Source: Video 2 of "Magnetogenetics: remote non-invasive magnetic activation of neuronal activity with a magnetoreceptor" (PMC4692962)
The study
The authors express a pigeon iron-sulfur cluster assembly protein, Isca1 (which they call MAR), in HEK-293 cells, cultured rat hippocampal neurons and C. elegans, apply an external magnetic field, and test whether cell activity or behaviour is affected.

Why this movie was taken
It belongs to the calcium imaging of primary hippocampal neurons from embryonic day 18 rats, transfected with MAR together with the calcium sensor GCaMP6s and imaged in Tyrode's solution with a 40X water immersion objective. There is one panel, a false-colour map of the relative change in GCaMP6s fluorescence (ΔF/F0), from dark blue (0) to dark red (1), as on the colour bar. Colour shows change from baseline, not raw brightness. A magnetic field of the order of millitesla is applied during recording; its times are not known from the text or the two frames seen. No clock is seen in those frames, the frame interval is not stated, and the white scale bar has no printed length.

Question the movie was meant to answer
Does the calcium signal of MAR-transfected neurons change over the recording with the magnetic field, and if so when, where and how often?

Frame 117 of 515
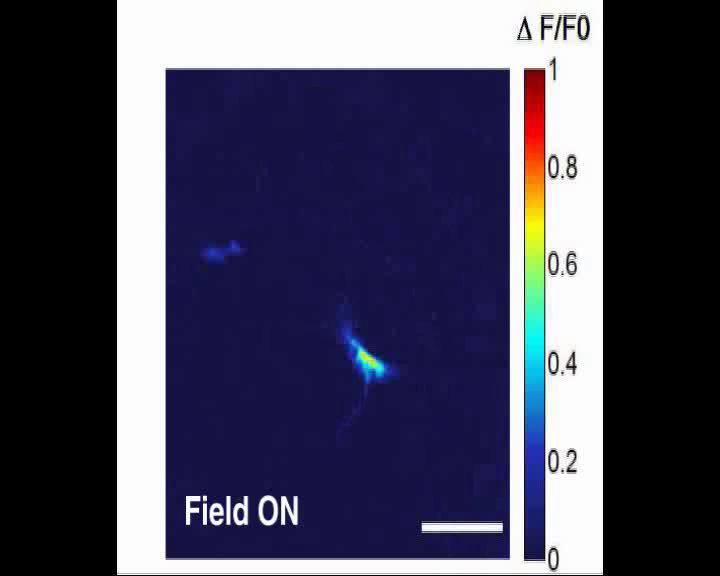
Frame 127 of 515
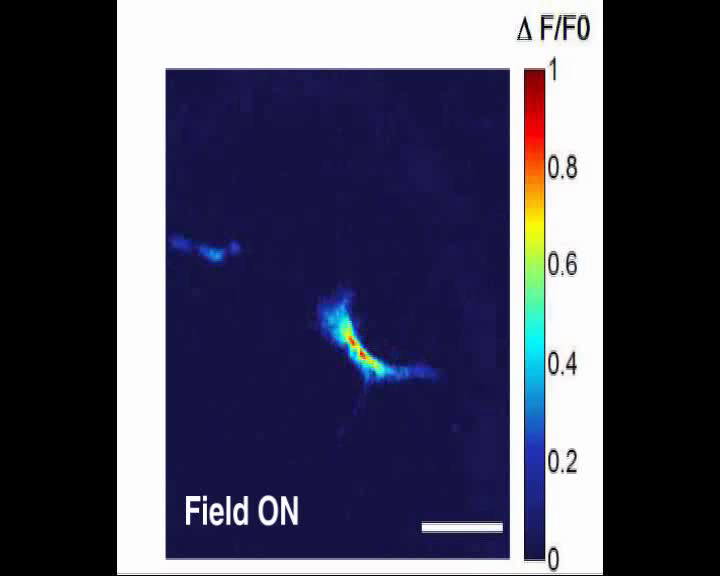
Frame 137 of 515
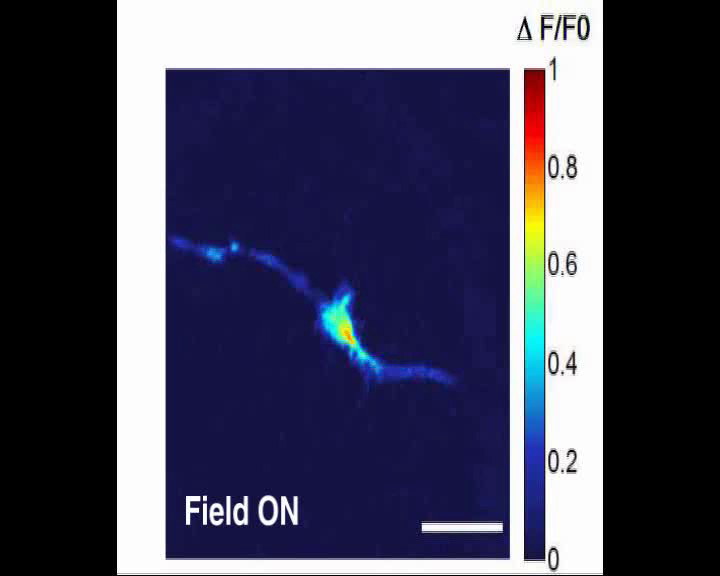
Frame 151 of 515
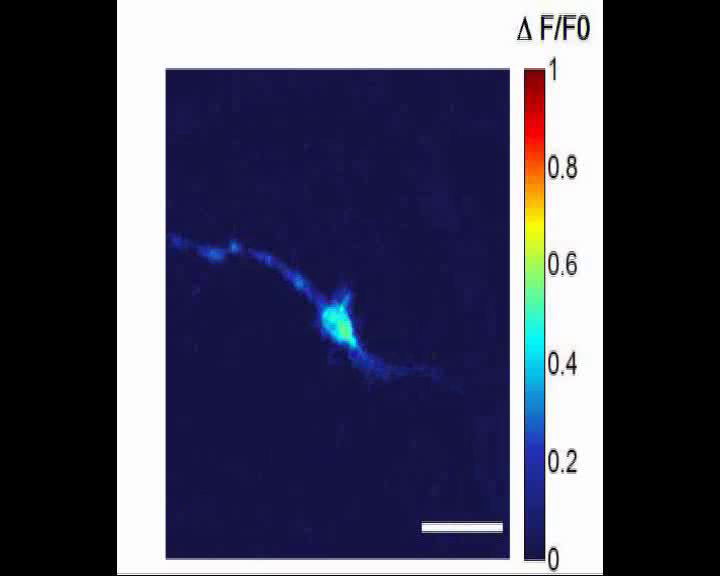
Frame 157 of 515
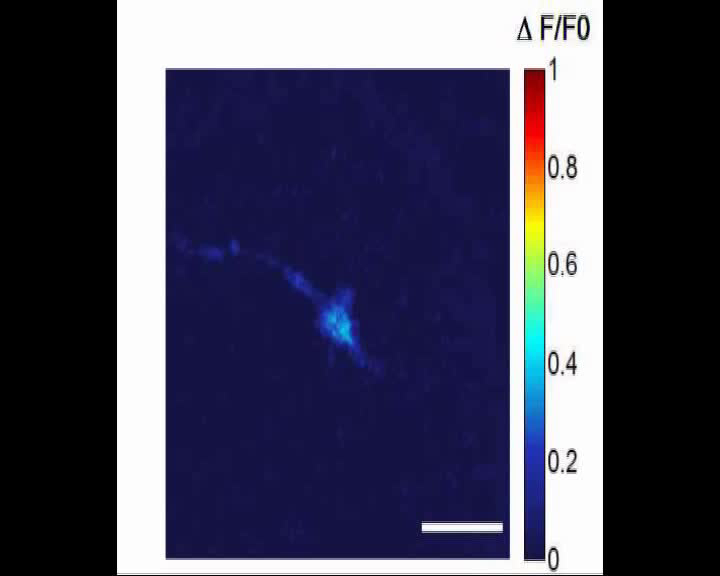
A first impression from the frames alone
The beaded process joins early in the first transient but last in the second, larger one. At frame 117 two separate patches far out on the beaded process already reach about 0.2, together with the steep rise in the proximal dendrite. The stretch linking them to the soma stays dark and fills only by about 137. In the second transient the dendrite is at 0.9 by 273 and the soma is well filled by 290, yet the same patches stay dark until about 295-301. A spike invading the whole arbor, or a bigger load of the same kind, should recruit them at least as early the second time. So the two events probably did not share one trigger or route: the outer patches may have had their own synaptic input, local channel entry or store release the first time, or may belong to another neurite touching this cell. My notes stressed the repeated route and understated this difference. It also bears on the field question, because a uniform field acting on a fixed set of channels would be expected to give a similar order both times.

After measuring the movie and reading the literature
Same neuron, two calcium events, different branch order
In the one neuron filmed, which brightened twice, a distant stretch of one branch lit up near the start of the first event, but in the second, larger event it appeared about four seconds after the opposite branch, so the two events did not look the same along the cell.

Three tests the claim needs could not be run: a fill to show that the beaded process belongs to this neuron, blockers to show what lit it, and raw fluorescence for exact onsets. What follows is 1 neuron and 2 events.

The neuron brightens once in each labelled field period (frames 101-150 and 266-315). In event 1, two spots far out on a beaded process rise in the same data frame as the steep rise in the opposite dendrite (frame 117: 0.18, 0.17 and 0.42), while the stretch between beads and soma reads zero until 132 and fills at 137. In event 2 the dendrite is at 0.86 and the soma at 0.42 by 278, and the soma at 0.80 by 288, yet the beads read zero until 298, when they appear with the link. The far-left tip comes at 309.

The beads peaked lower in event 2 (0.26 and 0.21, against 0.31 each) although the soma went from 0.57 to off the scale. The far right dendrite did the opposite: silent, then 0.33.

Several measurements go against a strong reading. Faint soma signal comes before the beads in event 1, and both events begin in the soma/dendrite zone. Inward filling of the link in event 1 rests on a value at the detection floor. In event 2 the beads fade by 349 while link and soma persist, as a separate neurite might. The paper's trace has a second step near 47 s, close to the beads' appearance, so event 2 may be two events added together.

The video is coarse: about 0.8 s per data frame, block-wise updates, values clipped at zero. A rise of 0.1-0.15 could be hidden; 0.29, the event-1 value at equal soma level, probably could not. Supplementary Fig. 1a shows the same lit beads and dark gap.

The best reading, at about 0.5, is a partly independent outer segment recruited early once and late once. A touching neurite is the main rival (0.25). Whether the source was synapses, channels or stores is untested, and common input to several sites fits as well as separate triggers. The order says nothing firm about the field; a replication saw no magnetic response and spontaneous oscillations unrelated to the field.

The paper pictures the two states and calls repeated responses similar; the passages read do not mention the order. The nearest opened paper reports dendrite-first rises. What remains new is a change of branch order between two events in one cell: a single case of a known kind.

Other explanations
1. Beads belong to another GCaMP neurite touching this cell (about 0.25). For: independent timing; a dim gap between patch B and link in both events; in event 2 patch A is gone by 349 while link and soma persist. Against: a continuous line joins beads to soma at both peaks, and they fade nearly together in event 1. Not excluded without a fill.
2. Compression, thresholds and clipping create the order (about 0.1). For: block skipping, snap-on values, negative baseline. Against: 0.29 against 0.00 at equal soma level exceeds the estimated hidden range of 0.1-0.15; the still shows the same dark gap. Shifts of a data frame or so and a weak hidden early rise in event 2 remain possible.
3. Spike train of one cell with variable invasion of the left branch (about 0.12). For: the two-step second event, with beads appearing near the second step. Against: silent link between lit beads and soma in event 1 for about 3 s is hard to obtain from spikes travelling out through it, unless the link responds more weakly (its peaks are about half those of the patches).
4. Focus or sideways movement (about 0.03). Against: beads return to the same place within about 2 px; focus was not measured directly.
FIELD: the changed order argues neither for nor against a field effect. Uneven channels, depleted stores or altered excitability could change it, and there is no field-off event in this cell.

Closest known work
Nearest opened: PMC9795003 (selected passages): cultured rat hippocampal pyramidal neurons; evoked calcium rises first in dendrites, then submembrane, centre and nucleus, with dendrite-to-submembrane differences up to 1 s. Same: cell type, dendrite-first start. Left as new: an isolated distal segment, and a change of branch order between two events of the same cell, in 1 neuron.
PMC5352684 (opened, selected passages): no magnetic response in MagR hippocampal neurons; spontaneous oscillations not locked to the field. Bears on the trigger, not on branch order.
Abstracts only: PMC9640570, local dendritic spikes in hippocampal PV interneurons starting at variable hot spots and propagating both ways; PMC8979587, back-propagating spikes fail to evoke calcium in particular branches of cortical layer 2/3 cells; PMC5895056, local spontaneous calcium signals at small axonal or dendritic loci in unpredictable patterns. Together they make event-to-event branch differences expected in kind.

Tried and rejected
Compression alone: block maps and switch-on values show it blurs timing and can hide weak rises, but probably not 0.3. Drift: centroid check, not supported. Negative baseline: about 0.04 on the paper's cell trace, too small, though not known for the beads themselves. Held frames: found and allowed for. Repeat in other movies: none suitable. Measuring the figure panels numerically: files not in the sandbox, so judged by eye. Direction of link filling in event 1: trace at the detection floor, not relied on.

